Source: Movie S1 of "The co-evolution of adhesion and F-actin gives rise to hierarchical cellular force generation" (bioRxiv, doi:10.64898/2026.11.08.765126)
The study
The authors image cells on fibronectin-coated surfaces (flexible micropillars, micropatterned islands, continuous coating) and measure adhesion protein, F-actin and contractile force at single, well-isolated adhesion sites over time.

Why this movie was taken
It shows one adhesion site on a micropillar array and how it was measured. Part of the edge of a spreading MDA-MB-231 cell (human breast adenocarcinoma) is shown, co-expressing GFP-vinculin (green, adhesion protein) and tdTomato-Tractin (magenta, F-actin). The dark discs are pillar tops, 2 µm across and 4 µm centre to centre. Left: image, with axes apparently in pixels (about 157 nm each). The yellow outline is the 240° sector used for measurement; the white arrow is probably the pillar displacement vector. Right, top to bottom: adhesion intensity A and F-actin intensity C in the sector (each scaled to a maximum of 1), and pillar displacement Δ in nm, a readout of force. Vertical blue lines on the plots are not explained. One frame every 30 s, about 208 to 239 min on the plot axis. No scale bar.

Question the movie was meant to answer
How do adhesion protein, F-actin and pillar displacement at a single site each change over time, and how do they compare?

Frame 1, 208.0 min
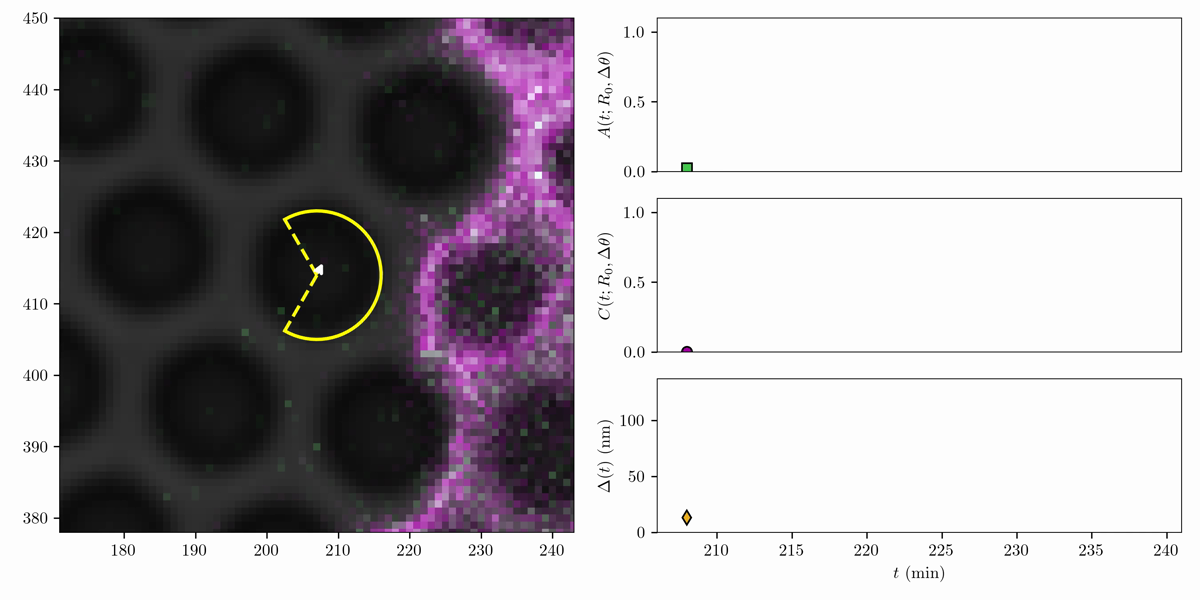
The MDA-MB-231 cell is spreading over fibronectin-coated pillars, and its edge has not yet reached the pillar chosen for measurement. In spreading cells generally, actin polymerisation pushes the membrane forward, and integrins in that membrane bind fibronectin. Talin links the integrins to actin filaments that flow rearward and are pulled by myosin II. Load on talin exposes sites for vinculin, which binds actin and reinforces the link. Because each pillar top is an isolated patch of matrix and a spring, one adhesion's vinculin, F-actin and inward pull can be followed together from before contact, showing whether the three rise and fall in step.

F-actin, reported by Tractin, forms a dense rim at the cell's front, curving around the neighbouring pillar and stopping roughly 1 µm short of the measured sector, most of which faces the cell. On the measured pillar, actin is near zero, vinculin is about 0.03 of its maximum and displacement is about 13 nm. With no visible cell contact, that displacement is probably tracking noise or an imperfect rest position rather than traction, so these values serve as the baseline. Vinculin shows only scattered speckle, with no clear adhesion plaque even on the neighbouring pillar.

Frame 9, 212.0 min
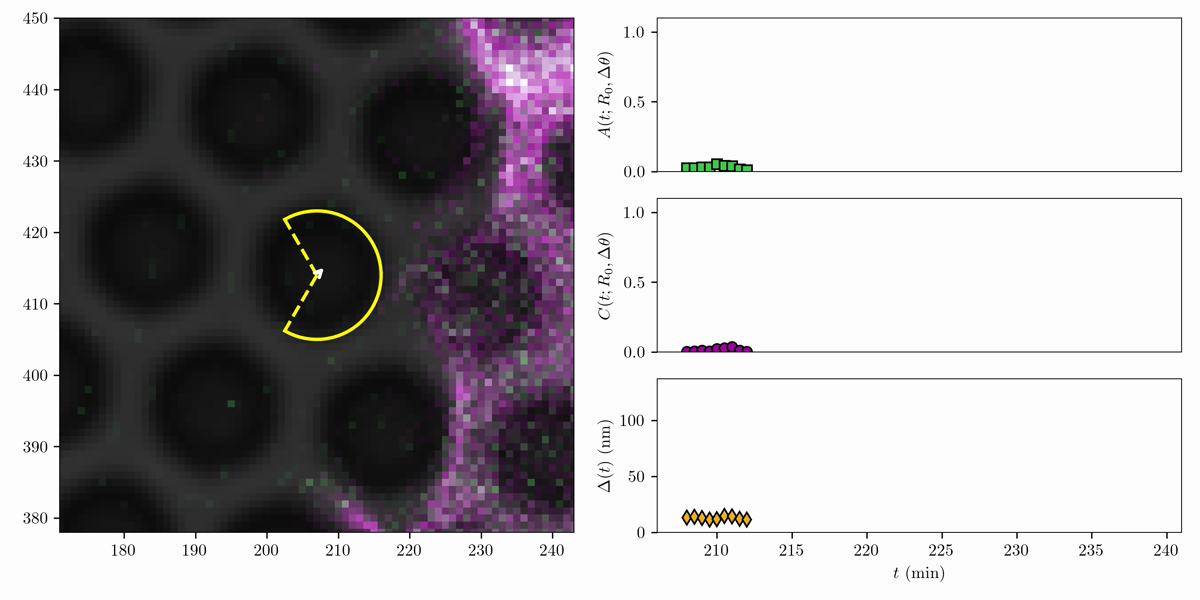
The cell's front makes a short, unsuccessful advance that briefly touches the measured pillar, then loses its dense actin locally. Until about 210.5 min, F-actin builds up around the neighbouring pillar and its outer side bulges to roughly half a micrometre from the sector. At 211.0 the front reaches across the gap as a pointed, actin-rich process, and a faint actin sheet runs about 1 µm along the near flank of the measured pillar. Within the next 30 s the process is gone and the rim has faded to patchy signal, while actin farther along the edge stays bright, which argues against bleaching or a general focus shift. Polymerisation there probably slowed while filaments were disassembled or carried rearward, as in the protrusion–retraction cycles of other spreading cells. The faint remnant could be thin lamella still in place, or a front that has lifted out of focus.

On the measured pillar, vinculin and actin rise only to about 0.06 and 0.04, then fall back, and displacement stays at 12–15 nm. The touch therefore left no lasting adhesion and no detectable pull, as expected if integrin bonds did not form or were lost before they were loaded.

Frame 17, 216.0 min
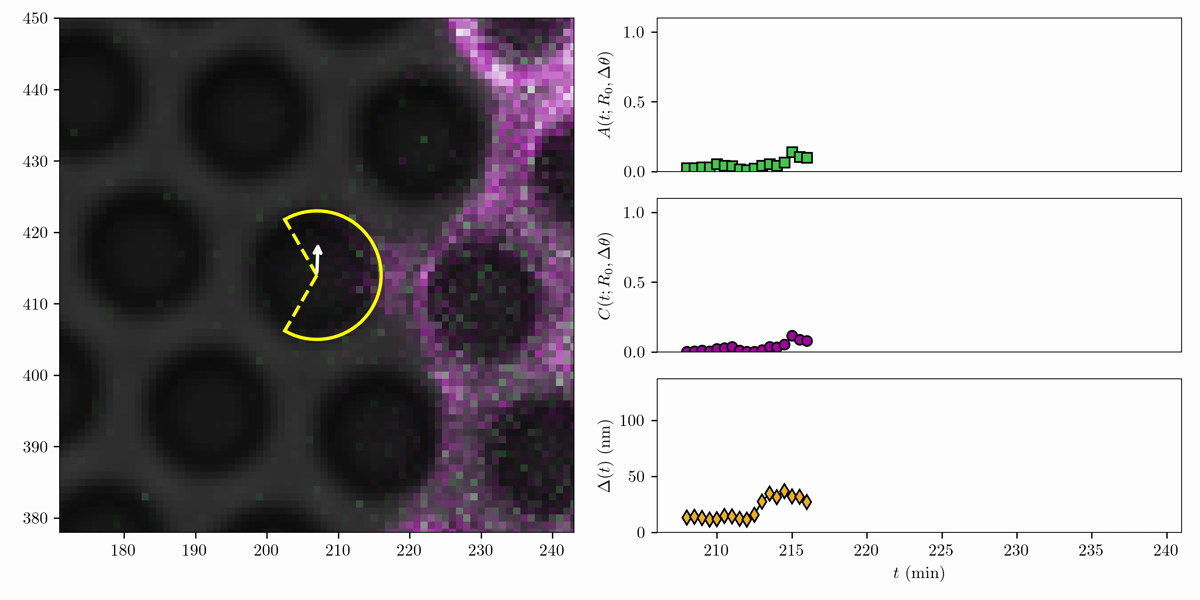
The cell's front protrudes to the measured pillar again, and this contact brings the first sign of mechanical coupling but not yet a mature adhesion. A faint process appears beside the pillar at 212.5 min, actin touches the sector's cell-facing edge by 213.5, and a thin filopodium-like extension briefly runs along the pillar's flank at 214.0. Dense actin lies against the sector until 215.0, then falls back to a rim around the neighbouring pillar, which fades by 216.0, leaving a faint bridge into the sector.

Displacement rises first, from about 16 to 35 nm between 212.5 and 213.5 min, while vinculin and F-actin peak only at 215.0 (about 0.14 and 0.11) and then partly decline together. A few early integrin–talin links could transmit force before much vinculin gathers. However, the pillar moves along the cell edge rather than toward the cell, so a sideways tug by a thin process is possible. Half of this rise is already present at 213.0, when the dense actin had withdrawn to the far side of the neighbouring pillar, so bias from a bright arriving edge cannot easily explain it all, though imperfect drift correction could contribute. Displacement has eased to about 27 nm, suggesting weak, unstable coupling.

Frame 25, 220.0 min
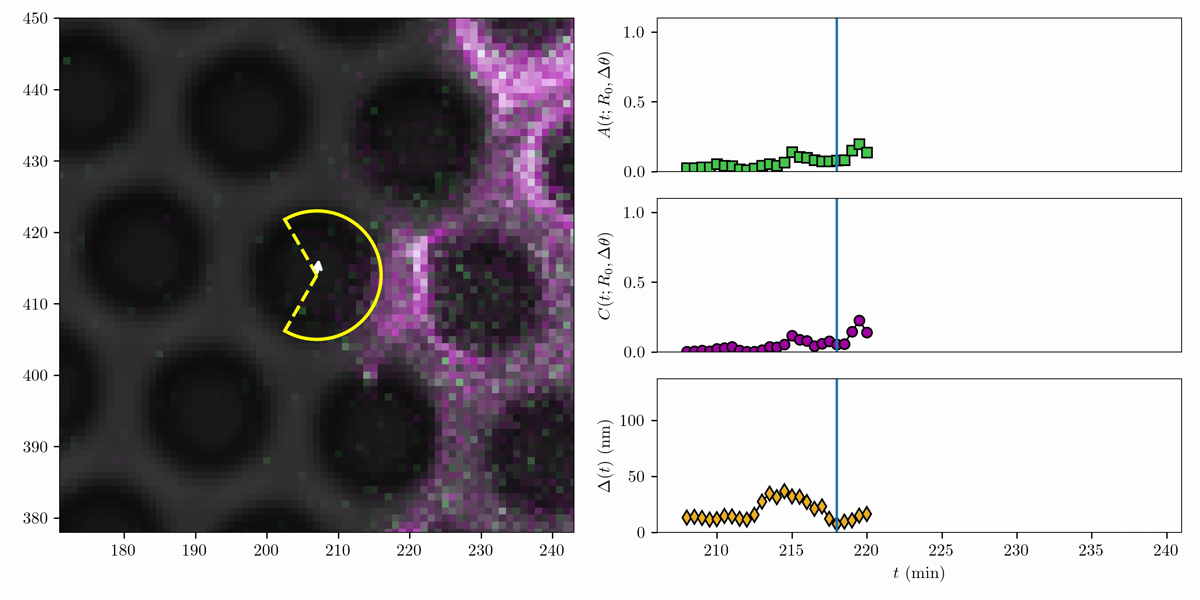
The cell's first hold on the pillar lets go, and another, denser protrusion then reaches it without yet pulling hard. From 216 to 218 min the pillar relaxes from about 27 to 7 nm while vinculin and F-actin stay low, as expected if the few early integrin–talin links detached or their load dropped. Falling below the initial 12–15 nm suggests the rest position is uncertain by several nanometres. The unexplained line coincides with this minimum; since the movie's legend says one adhesion was followed from formation to disassembly, it probably marks where the authors place its formation, after the earlier contacts.

At 218.5 min F-actin gathers in the gap between the pillars, and by 219.5 a dense band crosses onto the measured pillar's cell-facing flank. By 220.0 it has withdrawn to the neighbouring pillar, leaving fainter actin at the sector's edge. Vinculin and F-actin rise and fall together, peaking near 0.20 and 0.23, but no plaque forms, so vinculin may simply arrive with the protrusion. Displacement reaches only about 17 nm; more actin with less displacement than before further weakens the tracking-bias explanation.

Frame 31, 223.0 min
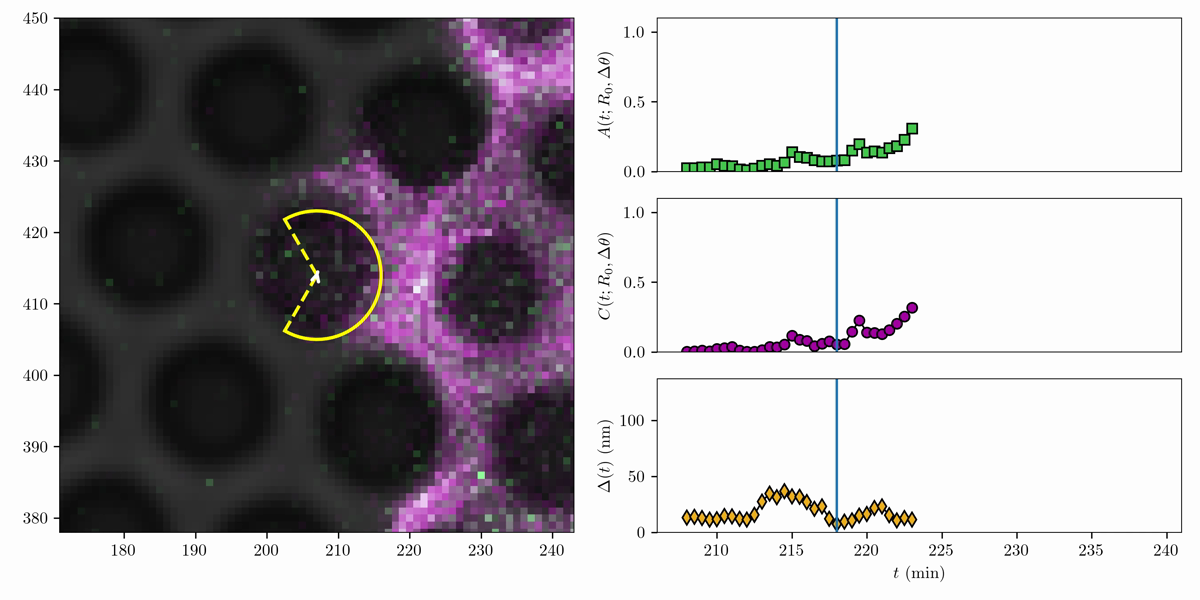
The cell tugs briefly on the pillar as its front retracts, then protrudes again and gathers vinculin and F-actin there without added pull. From 220 to 221 min the dense actin in the gap thins while displacement rises from about 17 to 23 nm and turns obliquely toward the cell, the direction expected of traction. By 222 min it is back near 11 nm. A few integrin–talin links were probably dragged by the retracting actin and then slipped, though a pull this small is close to the rest-position uncertainty.

At 222.0 a thin process skirts the pillar's flank, and by 223.0 dense actin fills the gap against its cell-facing side, with faint actin around the pillar itself. Vinculin and F-actin climb together from about 0.14 and 0.13 to 0.31 and 0.32, while displacement stays near 12 nm. So accumulation here precedes sustained force. With no distinct plaque, some vinculin may still be cytoplasmic, carried in by the advancing lamella, rather than engaged by loaded talin.

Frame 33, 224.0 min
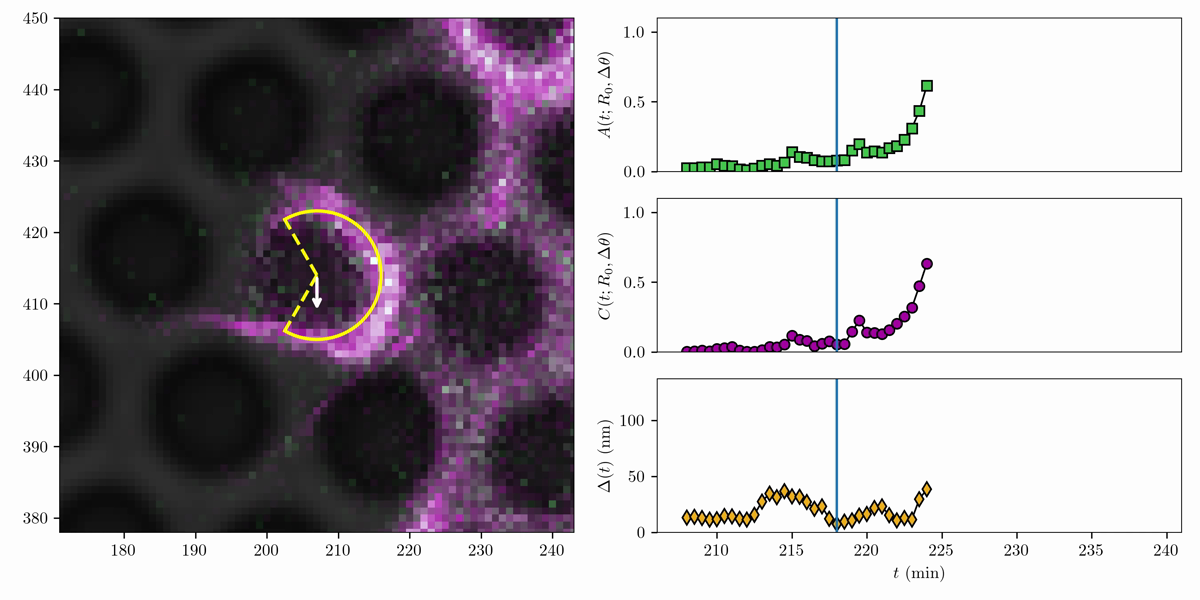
The cell wraps its front around the measured pillar and begins to load it while vinculin and F-actin build up rapidly. At 223.5 min actin lines the cell-facing flank and sends a tongue around one side. By 224.0 it forms a dense crescent hugging the flank, and a thin process reaches nearly 2 µm beyond the pillar, while actin in the gap behind thins. The front has probably shifted its actin assembly onto this pillar, though condensation of existing filaments is also possible.

Vinculin and F-actin both about double in one minute, to 0.61 and 0.63, and overlap in bright spots within the crescent. This makes genuine adhesion growth more likely than passive arrival with the lamella, without excluding it. Displacement rises only after this build-up began, from 12 to about 39 nm, barely above the earlier transient. It points toward the cell at 223.5, as traction should, then swings along the edge, perhaps because the asymmetric crescent and side process pull unevenly, or because bright actin biases tracking.

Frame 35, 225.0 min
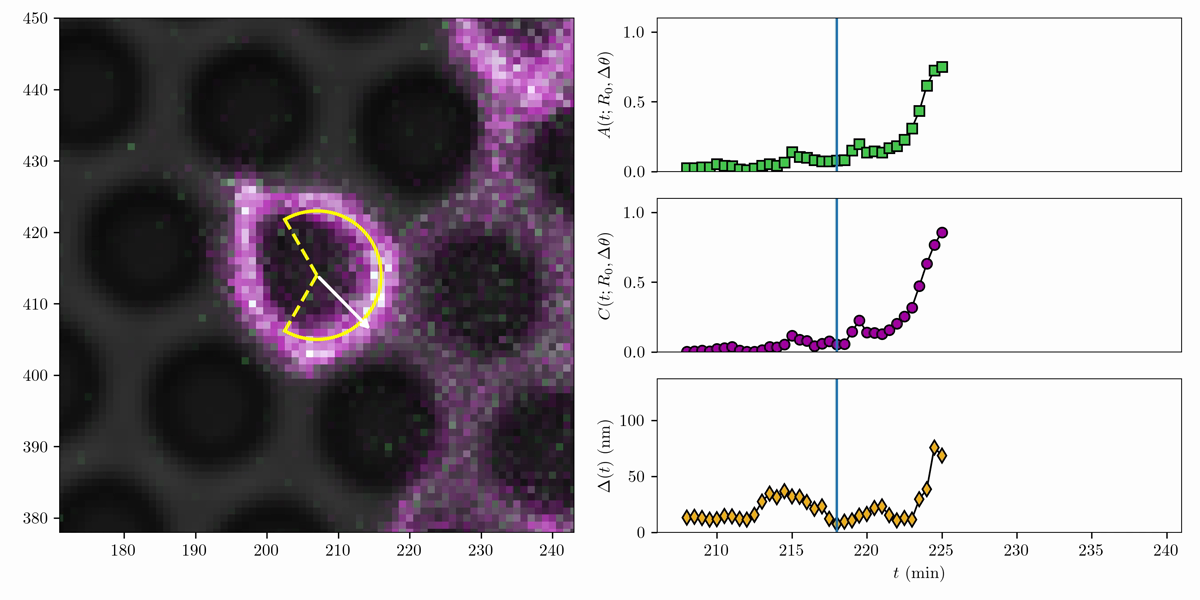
The cell completes its grip on the pillar and pulls clearly for the first time. By 224.5 min the front has closed a dense F-actin ring around the pillar, and by 225.0 its outer side bulges into angular corners, so the new leading edge probably lies just beyond the pillar. That outer actin falls mostly outside the measured sector.

Displacement doubles from about 39 to 76 nm in 30 s, well above the rest-position uncertainty, then eases to 69. Its direction swings from mainly along the edge to obliquely toward the cell, making traction more convincing than tracking bias. Vinculin and F-actin had already passed 0.6 of maximum before this jump, so assembly leads the main pull here.

Vinculin now slows (0.61, 0.72, 0.75) while F-actin keeps climbing (0.63, 0.77, 0.85). Vinculin sites may be filling as actin accumulates and myosin probably begins pulling. Bright overlap persists on the cell-facing flank, consistent with an engaged adhesion, though no discrete plaque is resolved.

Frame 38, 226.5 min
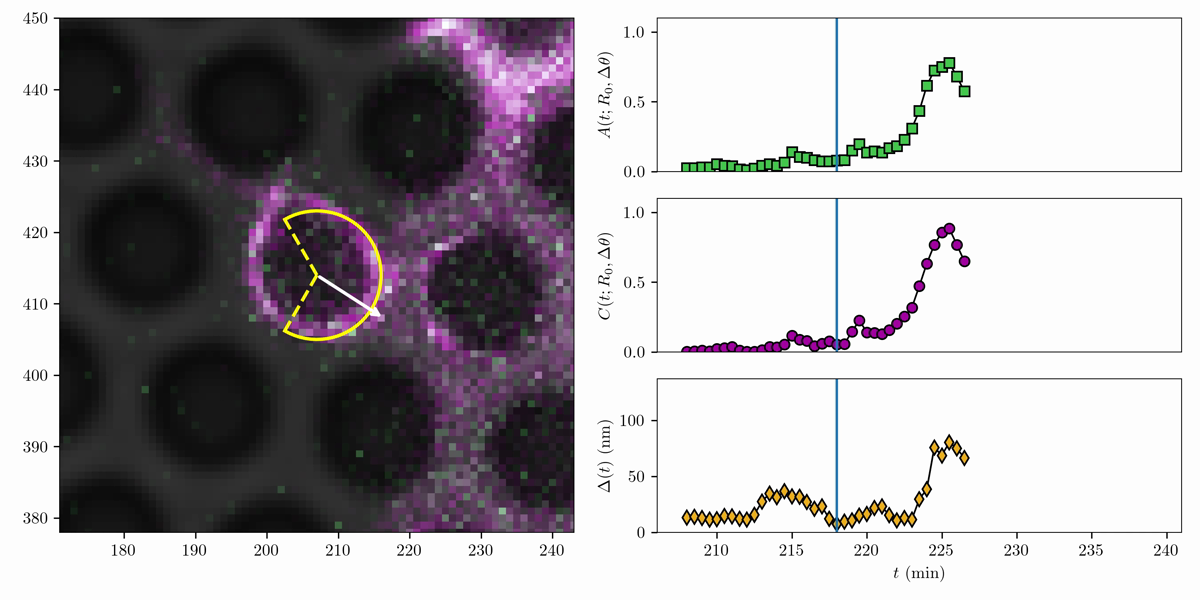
The cell keeps its grip on the pillar as the surrounding protrusion collapses, unlike the earlier contacts that slipped. At 225.5 min the front still extends a pointed corner about 3 µm past the pillar. By 226.0 this corner has drawn back into short processes and the outer edge has pulled in against the pillar, and by 226.5 only a thin F-actin ring with one small spike hugs it. Protrusion has probably stalled there, with filaments disassembling or being carried rearward. Actin stays bright elsewhere in the cell and appears on the neighbouring pillar's facing flank, arguing against bleaching.

Vinculin and F-actin peak together at 225.5 (about 0.78 and 0.89), then fall by about a quarter to 0.57 and 0.65. Their nearly constant ratio suggests coupled loss, or simply a thinner lamella, and weakens the idea that vinculin sites had filled. Displacement also peaks then, near 80 nm, but eases only to 67 and turns further toward the cell. The remaining links therefore still carry traction, probably from myosin pulling or the retracting actin.

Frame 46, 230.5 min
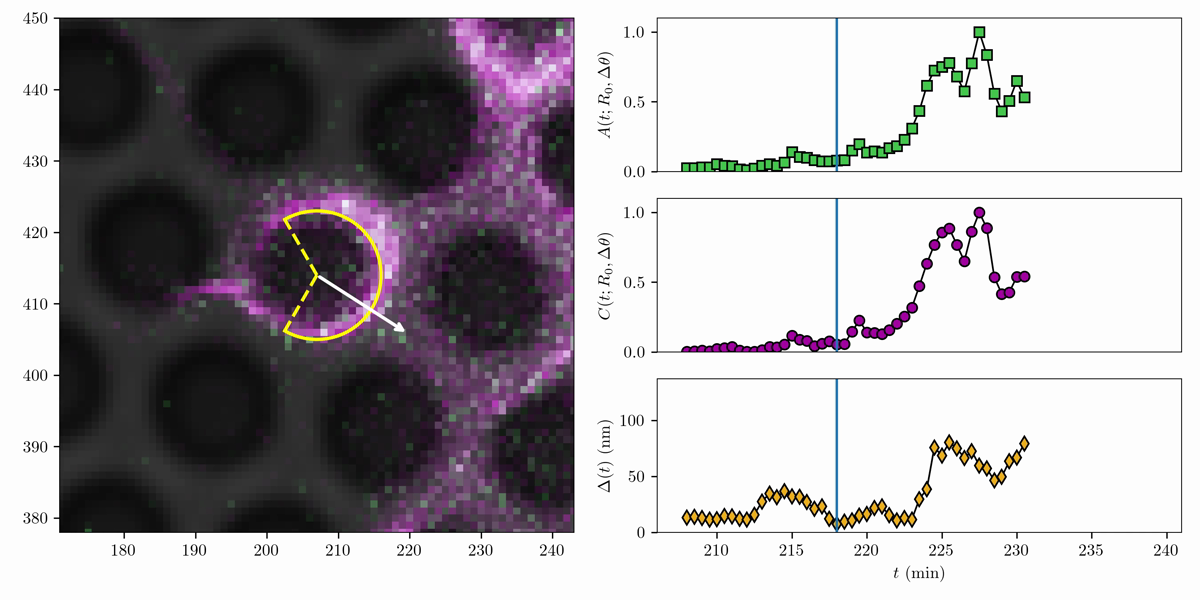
The cell renews its ring of F-actin around the pillar, loses most of it and then protrudes again, while its pull follows a different course. The 225.5 min peak was therefore only a local one. By 227.0 the thin ring has thickened, and vinculin and F-actin reach their maxima together at 227.5, yet displacement falls from about 72 to 60 nm. By 229.0 only patchy actin remains, both signals are near 0.4, and displacement has dipped to about 46–50 nm, directed toward the cell.

A ring re-forms by 229.5, strongest on the pillar's outer side, the front spreads past the pillar with two pointed corners at 230.0, and by 230.5 it has drawn back to one thin process and a dense crescent on the cell-facing flank. Displacement recovers to about 79 nm, as high as at 225.5, although F-actin regains only about 0.54 and vinculin peaks at 0.65 at 230.0 before easing to 0.53. Vinculin rises ahead of F-actin in this recovery, so it does not merely copy total actin. Force does not simply track the amount of either; fewer links probably carry more load each, pulled by retracting actin or myosin. However, some of the crescent lies outside the sector, so its vinculin and actin are partly missed.

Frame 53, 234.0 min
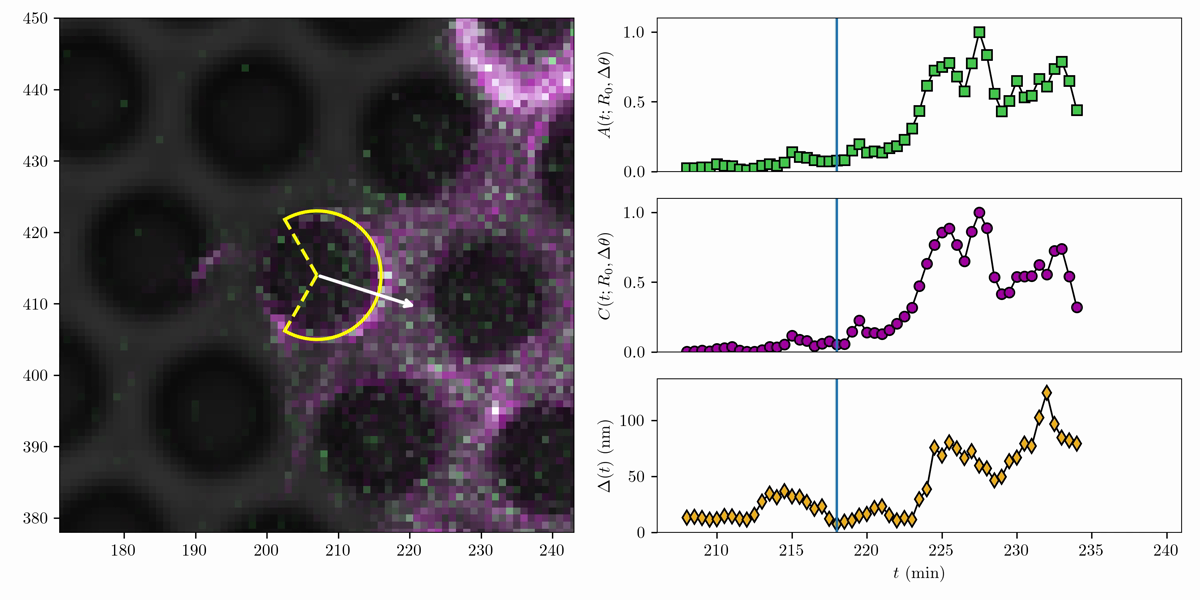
The cell pulls hardest yet on the pillar, then loses most of the F-actin around it while keeping much of the pull. By 231.0 min the front sends processes past the pillar, and by 232.0 it closes an angular rim beyond it. Displacement climbs from about 77 to 125 nm in that minute, toward the cell, while vinculin and F-actin rise little (to 0.61 and 0.55), partly because the outer rim lies outside the sector. Actin retraction or myosin probably adds load to existing links.

As the rim tightens into a ring by 233.0, vinculin and F-actin reach about 0.79 and 0.74, but displacement drops to 85 nm, perhaps as some loaded links slip. The ring then fades; F-actin falls to 0.32 and vinculin to 0.44, yet displacement remains near 80 nm. A small, stable set of links, pulled by actin too sparse to resolve, could sustain this. Vinculin's slower loss suggests some adhesion outlasts the protrusive actin, weakening the earlier idea of strictly coupled loss, though diffuse vinculin may contribute.

